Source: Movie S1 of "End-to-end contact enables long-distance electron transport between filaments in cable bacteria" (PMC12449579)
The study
The authors put freshwater river sediment rich in cable bacteria (long, multicellular, gliding filaments) into a glass microchamber slide and follow living filaments by microscopy and Raman spectroscopy. One semicircular chamber holds sediment (source of sulfide and bacteria), the other holds air (source of oxygen); a water-filled gap 5 mm wide and about 90 µm thick separates them under a coverslip.

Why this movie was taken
It is part of the basic description of how filaments move and position themselves in the slide, cited for about 48 h of dark incubation. Wild, unlabelled filaments (Candidatus Electronema) are seen by transmitted light; there is no fluorescent marker, and the orange background is not a reporter. Single panel. The dark area at left is probably the edge of the sediment chamber, with the air chamber off to the right; this is inferred from the paper's layout, not labelled. Daily recordings lasted about 2 h; this movie's frame interval and duration are not stated, and no clock is printed. Scale bar 200 µm.

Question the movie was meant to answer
How do the filaments move and change shape in the gap between the chambers, and in which direction?

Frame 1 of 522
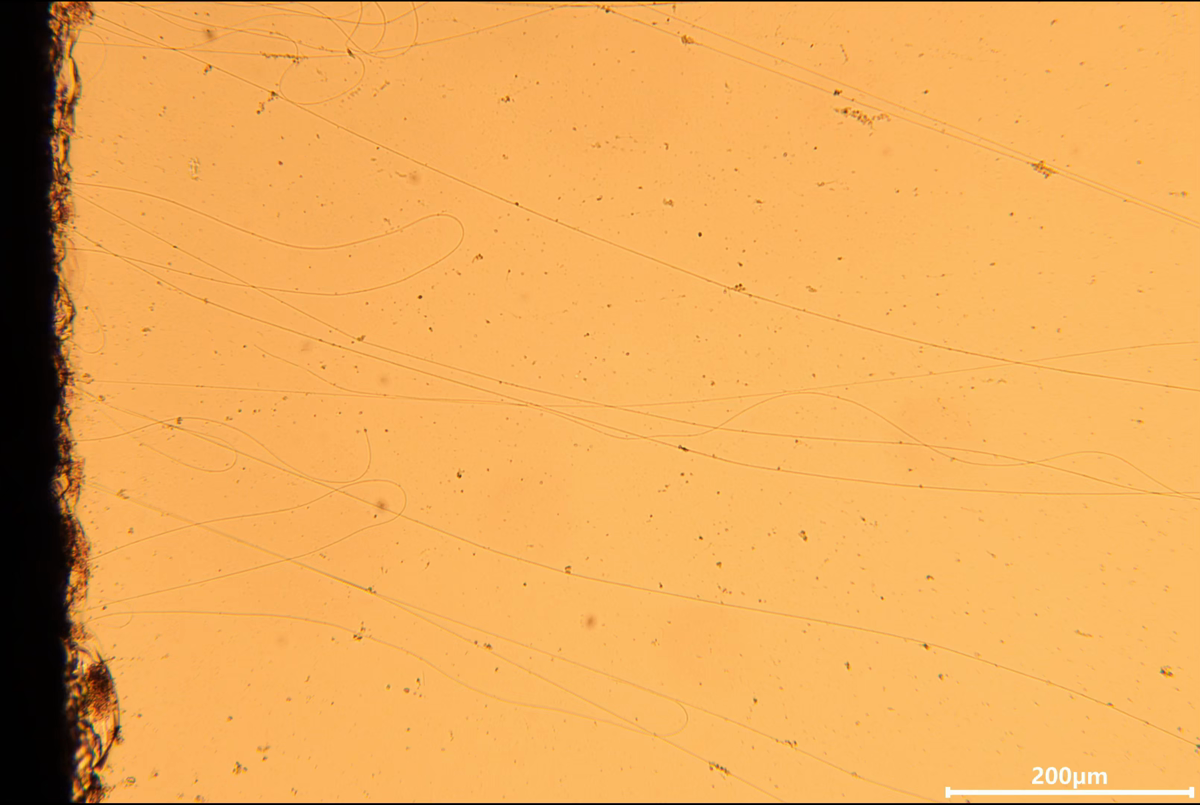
Cable bacteria have left the sediment and now lie partway across the gap between their electron donor and acceptor. Each hair-thin line is one filament, a chain of many cells joined end to end. In other work, conductive fibres in the shared cell envelope carry electrons along the chain, so cells in sulfide oxidise it while cells in oxygen, at the other end, reduce oxygen [PMC7071850]. A filament therefore profits from spanning both zones, and because it glides (the motor is unresolved, though polymers excreted during motility are reported [PMC10036481]), it can reposition itself as the gradients shift. The movie probes how filaments do this, and in which direction.

Two arrangements coexist here. Several filaments run nearly straight from the sediment edge and out of view toward the presumed oxygen side, more than 0.9 mm away, so they could connect the two zones, although their far ends are not visible. Others are bent, with the bends pointing into the gap. Two large hairpins, about 270 and 310 µm out, lead both arms back to the sediment; the farthest bend, about 490 µm out, has only a short second arm, roughly 60 µm long, which ends freely along a straight neighbour. A nearer filament also ends freely in a hook, a wavy one already has an end loose about 145 µm out, and smaller loops sit close to the edge. Hairpins may arise when a filament's middle is pushed outward while both ends stay in the sediment, but a single frame cannot show whether they are advancing or retreating.

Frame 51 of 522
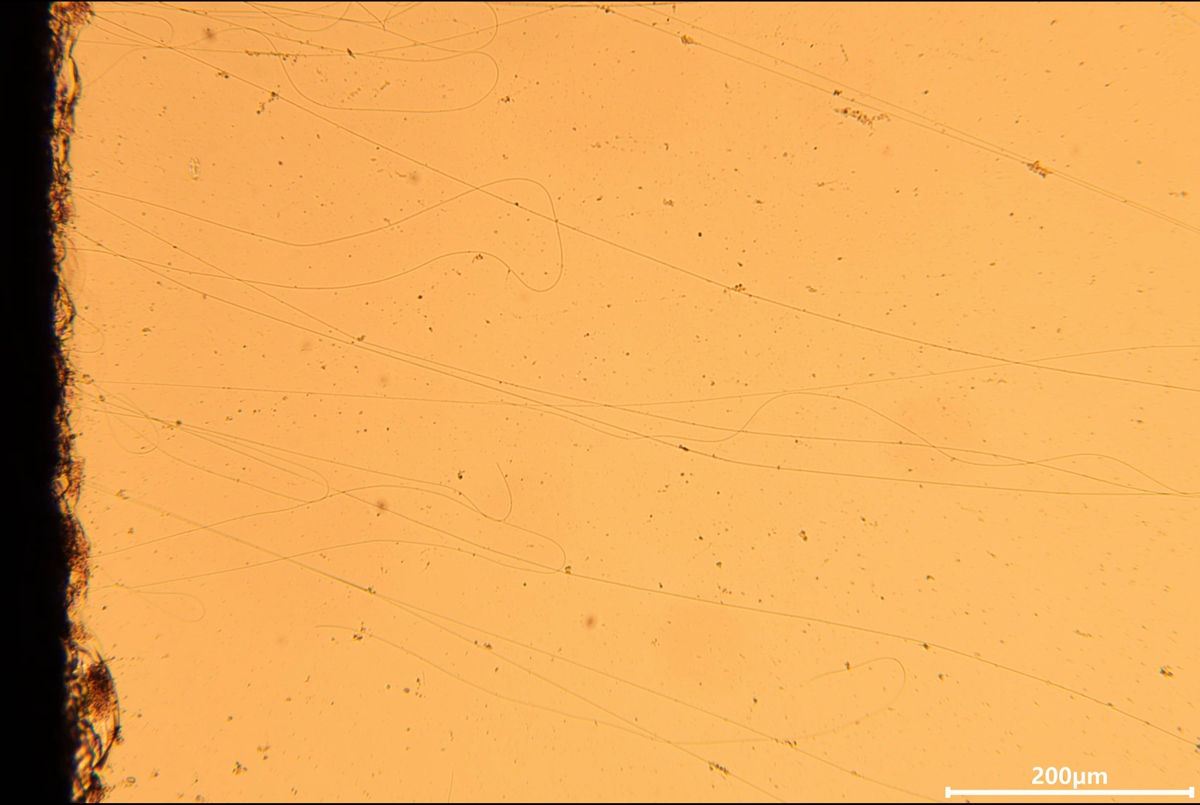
The bent filaments are advancing away from the sediment, toward the presumed oxygen side, which settles the direction left open earlier. The three largest bends move roughly 80, 130 and 175 µm outward at a fairly steady pace, and new small loops emerge near the edge. Neighbouring straight filaments and settled debris barely move, so bulk flow is unlikely; the filaments are probably gliding.

The farthest bent filament now shows both its ends, since its rear has left the sediment. In the last two fifths of the interval that rear end slides about 85 µm, the bend about 77 µm and the short free tip about 62 µm. A bend moves at about the mean of its two arms, so here both arms travel outward and neither stays put. The smaller hooked filament likewise carries its free tip outward with its bend. Hairpin-like bends therefore do not need both ends held in sediment. Each arm may generate outward thrust, meaning opposite directions along one filament, though the rear arm could instead push the bend and drag the short tip. The uppermost large hairpin also widens and kinks at its bend, probably buckling as filament feeds forward faster than the bend advances.

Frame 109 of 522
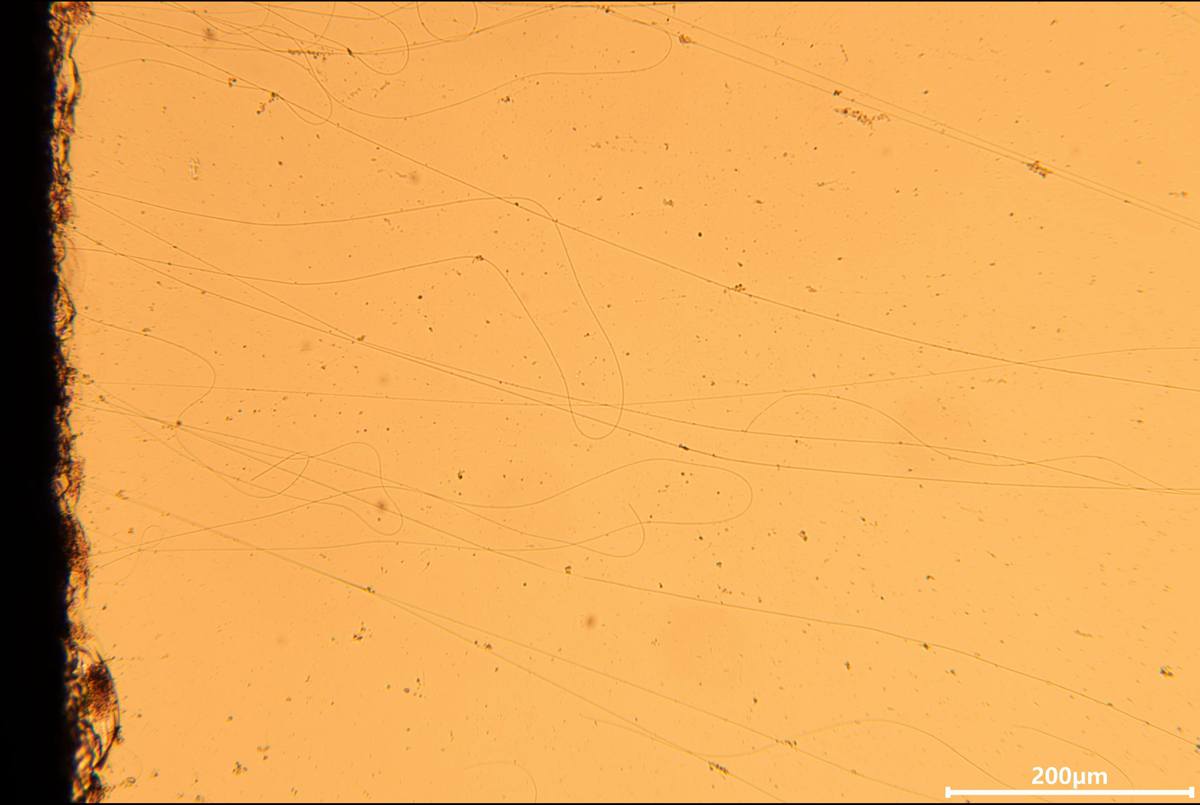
The filaments keep feeding outward, but some advancing bends are now diverted sideways. The uppermost hairpin's bend gains roughly 140 µm, whereas in the large hairpin below it the bend swings until it runs largely parallel to the sediment edge, adding perhaps 50 µm outward and 120 µm sideways. Closer to the sediment, new loops become sinuous, and one free-ended filament curls across itself. Probably thrust along the arms delivers filament faster than drag or surface contact lets the bend advance, so these thin, flexible chains buckle. A sensed chemical cue could also steer them. Not every loop progresses: one low, near-edge loop that crosses itself folds sideways and is drawn back, its tip losing roughly 30 to 40 µm.

A wavy filament in mid-gap behaves differently. Its rear end moves outward about 200 µm while the remaining curve stays in place, as expected if it glides along its own track. This qualifies my earlier remark: straight filaments that seem still may also be gliding lengthwise, which is hard to see without an end in view.

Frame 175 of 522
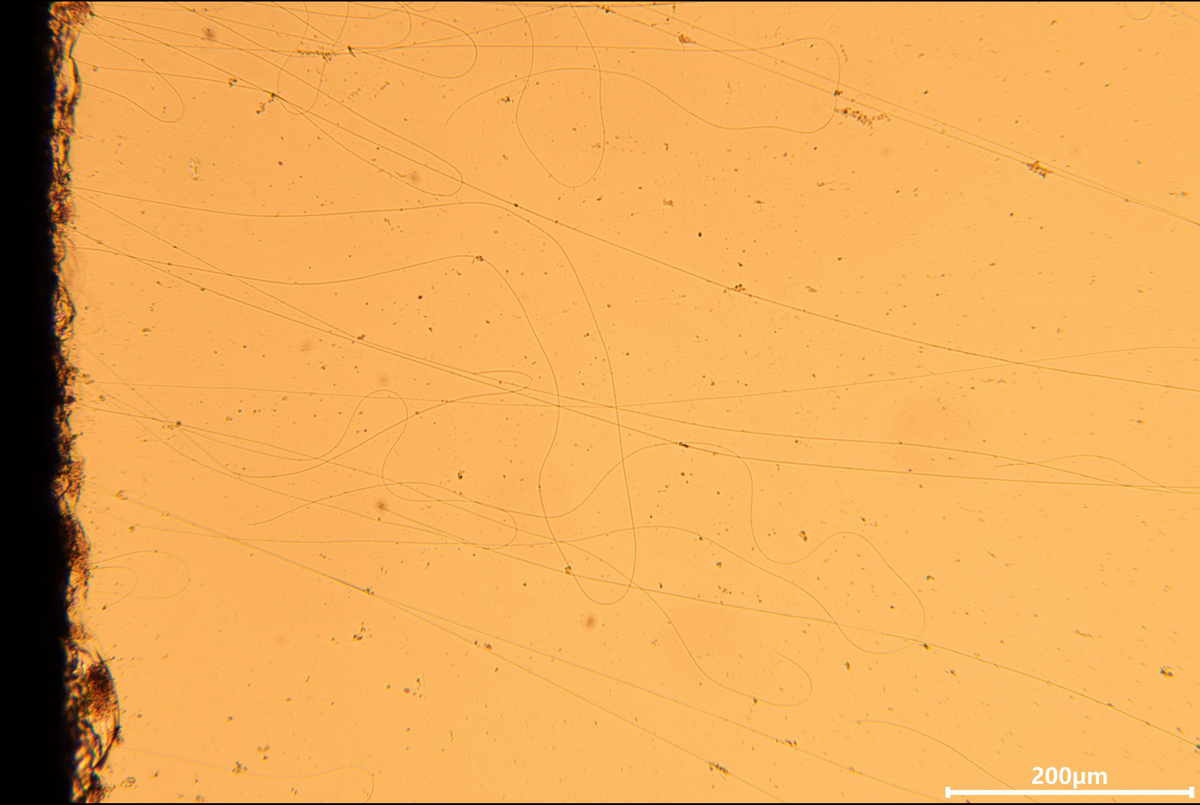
The filaments are feeding outward and now pulling rear ends free of the sediment. The uppermost hairpin gains about 140 µm and trails a loose end. The farther of the two lower bends gains about as much, with sideways drift, and its own rear end has left the sediment and lies about 140 µm out. In the wide hairpin, however, the bend runs another 130 µm parallel to the edge with almost no outward gain.

Two hooked filaments suggest where the force arises. In each, the bend and free tip advance together by about 175 to 190 µm, keeping a similar short arm, so little filament passes around the bend. Behind the younger hook, the filament that had curled across itself, a slack bow near the edge is soon drawn straight. Probably cells in the exposed part generate thrust and pull the rear, so pushing from the sediment alone is unlikely. Buckling would then occur where parts of one chain advance at different speeds.

The wavy mid-gap filament slides another 200 µm along its own track. The near-edge loop that had been drawn back closes up at its crossing point while one of its arms bulges into a new loop, so its slack is probably handed on; the new loop then stalls. Progress still varies between filaments.

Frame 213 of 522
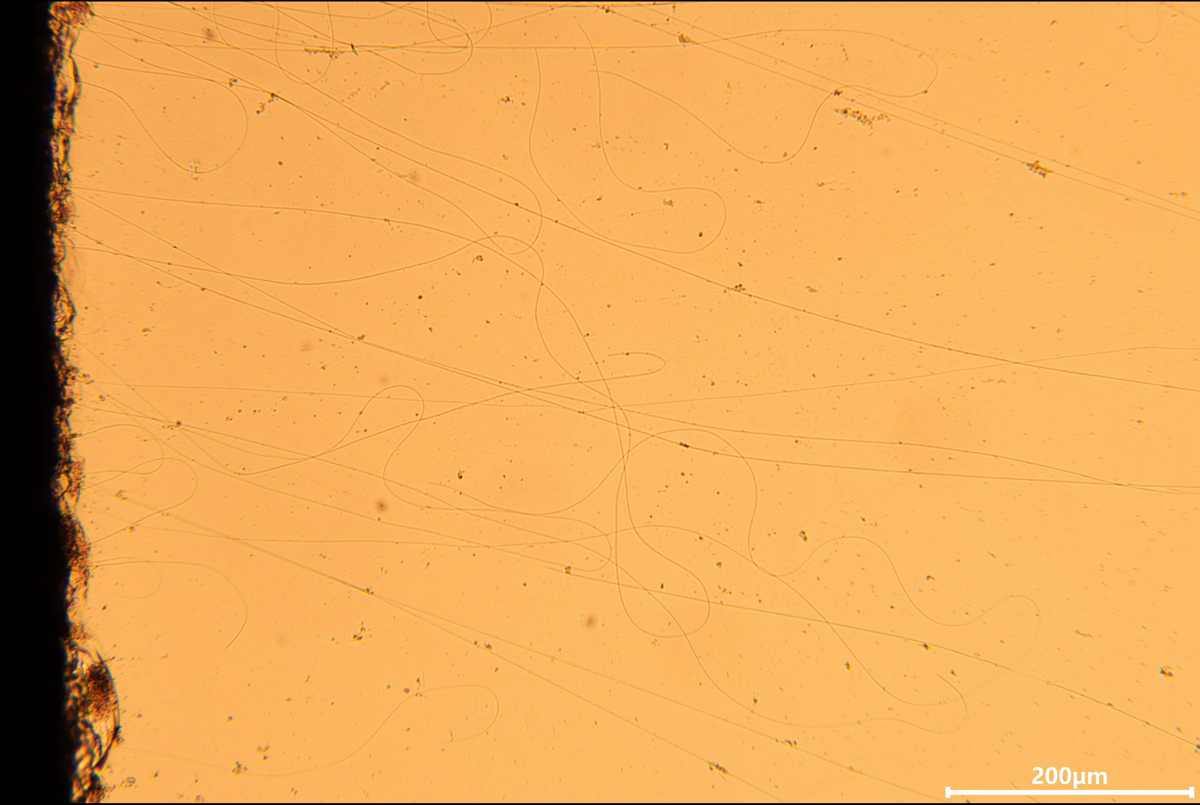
The sediment is still releasing filaments, and they emerge bend first: two new loops appear at the mid-height edge and reach roughly 70 and 95 µm into the gap. Filaments already outside keep advancing. The uppermost hairpin and the lowest large hairpin each gain about 80 to 95 µm, and the hooked filament about 130 µm. The wide hairpin, previously diverted along the edge, regains some 60 µm outward as its arms narrow and cross.

Filaments seem to advance in more than one way. The hooked filament again carries its free tip along with its bend. In the lowest large hairpin, by contrast, the loose rear end slides about 150 µm along its own curve while the bend gains about 95 µm and the other arm still leads back to the sediment. Equal arms would move end and bend alike, and a still second arm would let the end cover twice the bend's distance, so the free arm probably supplies most, but not all, of the movement. A nearly straight filament meanwhile slides about 140 µm lengthwise, visible only because its rear end now lies in the gap. Elsewhere, waves left behind an advancing bend barely shift, perhaps because surface contact or slime holds them in place.

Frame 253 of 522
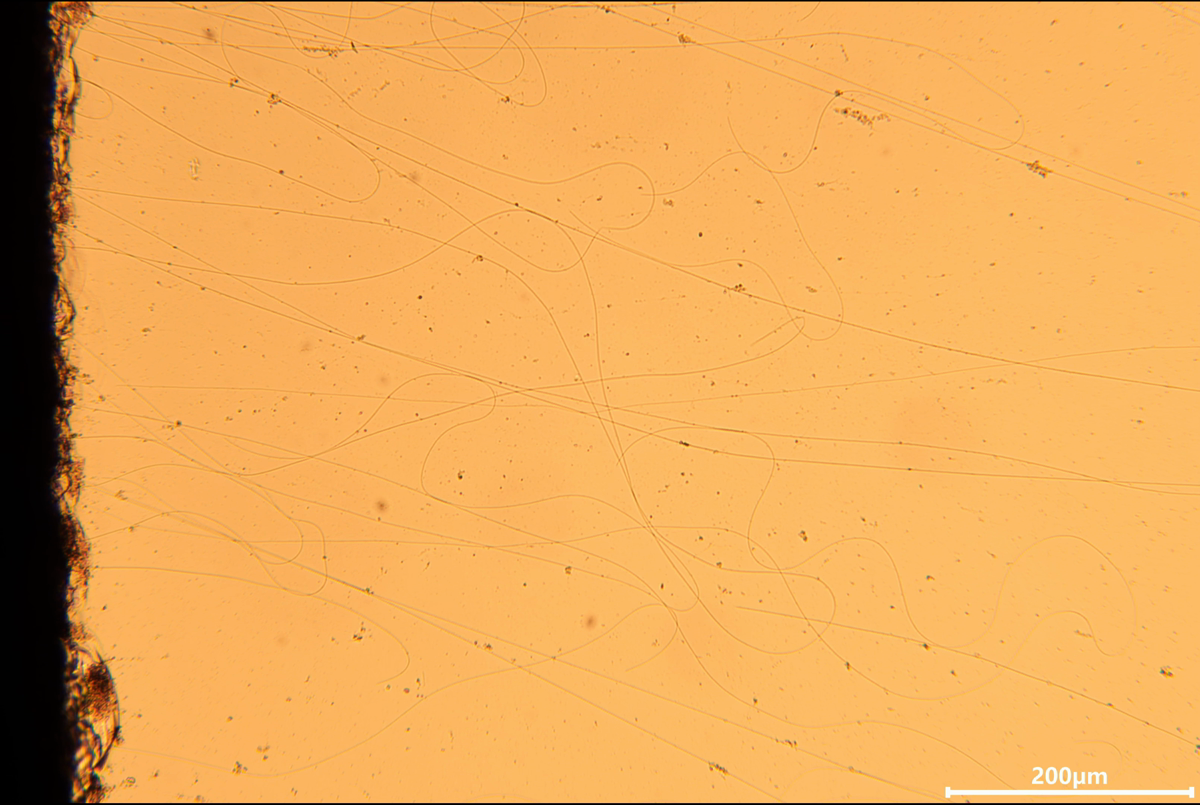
The filaments keep gliding outward, and another of the nearly straight ones now shows it too: its rear end has just left the sediment and lies roughly 35 to 40 µm into the gap, while the straight filament freed earlier slides about 150 µm farther. Straight filaments can thus move lengthwise unnoticed. If their rear cells still oxidise sulfide, they now probably depend on sulfide diffusing out of the sediment.

Bends across the gap advance together: the outermost two gain about 70 to 80 µm, the hooked filament about 125 µm with its free tip, and the recently emerged loops about 100 to 140 µm. Another small loop appears at the upper edge, so recruitment continues.

In mid-gap, the loose rear end of the lower outermost filament follows its own curve for about 175 µm, although it briefly runs along another filament. The bend at its front gains about half as much, so here one arm probably rolls past a nearly still one. The waves between them hardly shift, so the cells probably follow a path fixed by surface contact or slime.

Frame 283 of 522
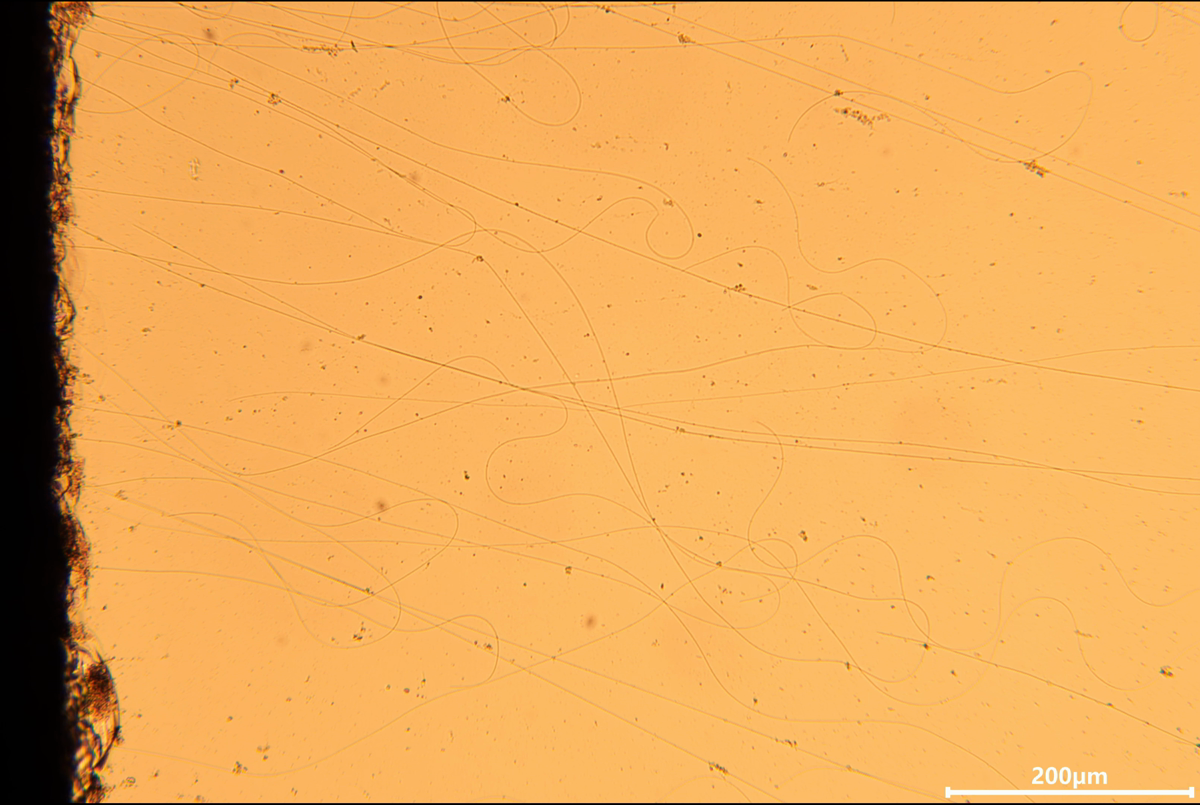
The filaments keep gliding outward, and the two straight filaments with free rear ends confirm lengthwise movement: their ends slip roughly another 90 and 120 µm. Several bends cover similar distances, about 75 to 105 µm near the edge and 60 µm at the upper outermost bend, while the lower outermost bend appears to pass out of view. An arm that rejoined the mid-height edge no longer reaches it, probably because its end has pulled free.

A mid-gap S-curve shifts about 60 µm outward almost unchanged, with its forward- and backward-facing bends moving together, so not every wave stays fixed to a track. It also displaces a debris particle a few micrometres as it crosses it, evidence of contact by the filament rather than flow. Either the whole curve is carried, or filament feeds through both bends; the outline alone cannot separate these.

Another bend instead curls into a nearly closed circle, gaining only about 30 µm, probably because it buckles as filament feeds in.

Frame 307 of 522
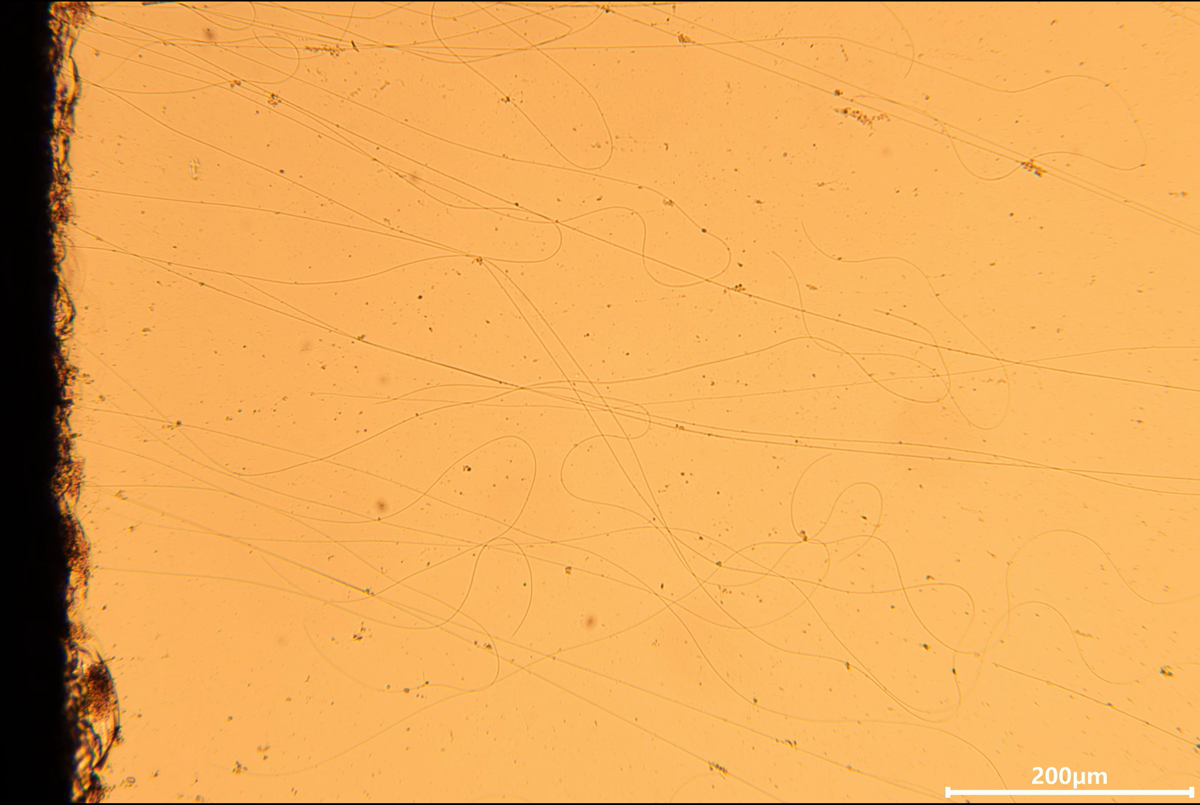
The exposed filaments keep gliding outward, and slack that built up earlier is now being used. The nearly closed curl in mid-gap opens into a wider S-shaped wave while its bend gains about 30 µm. Buckling here therefore seems reversible, as expected for a flexible chain whose sections advance at different speeds. Next to it, a long bowed arm straightens sideways toward its neighbour, probably because it is pulled taut from ahead; this again shows that filaments are not always held to a fixed track.

The S-curve farther down is displaced another 60 to 65 µm with its shape largely kept, and the loose rear end behind it also moves outward by at least a similar distance. That favours the whole exposed chain being carried, although crossings obscure the end. Another loose end slides about 70 µm along its own curve. Near the edge, a loop at the upper side gains about 80 µm, whereas the upper outermost bend gains about 45 µm, so rates still differ between filaments.

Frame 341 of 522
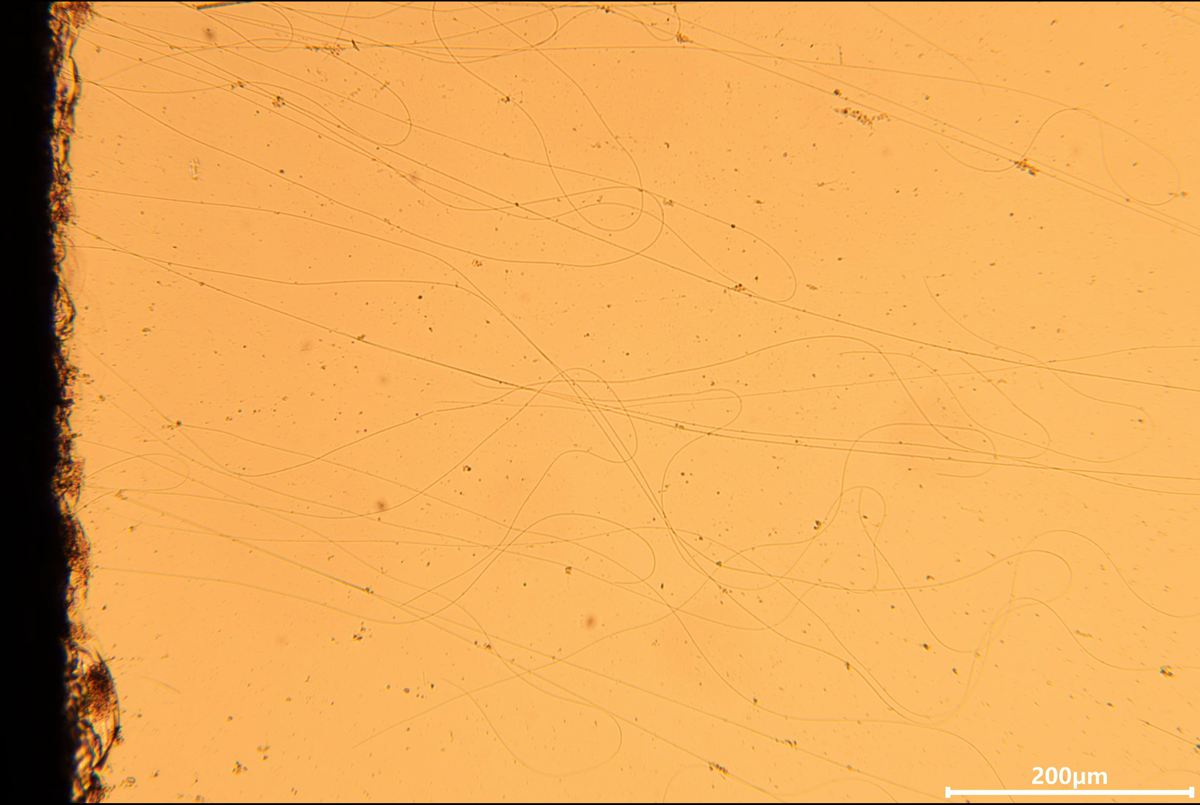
The sediment is still recruiting filaments while those outside keep gliding outward: a new loop at the mid-to-low edge already reaches about 95 µm into the gap, and several other loops gain roughly 80 to 100 µm. The mid-gap S-curve again keeps its shape, its two opposite bends moving about 75 and 80 µm. Lower down, a filament only about 40 µm long slides clear of the sediment end first, with both its ends in view; it is probably a cable bacterium fragment, and it moves although it spans neither zone.

Contact forces now show more clearly. A filament that was kinked over a debris particle slips off and cuts the corner into a smooth curve, suggesting that tension, or the chain's own stiffness, had pressed it there. Farther out, another particle beside a filament shifts about 15 µm while most nearby debris stays put, so the filament probably pushes or drags it.

Slack keeps being both used and created. The S-shaped wave that opened from the near-circle straightens into a slimmer hairpin, its bend gaining about 50 µm, which supports reversible buckling. Another bend crosses a bundle of straight filaments without visibly displacing it, and a fresh undulation forms along its trailing arm, probably where that arm feeds in faster than the bend advances.

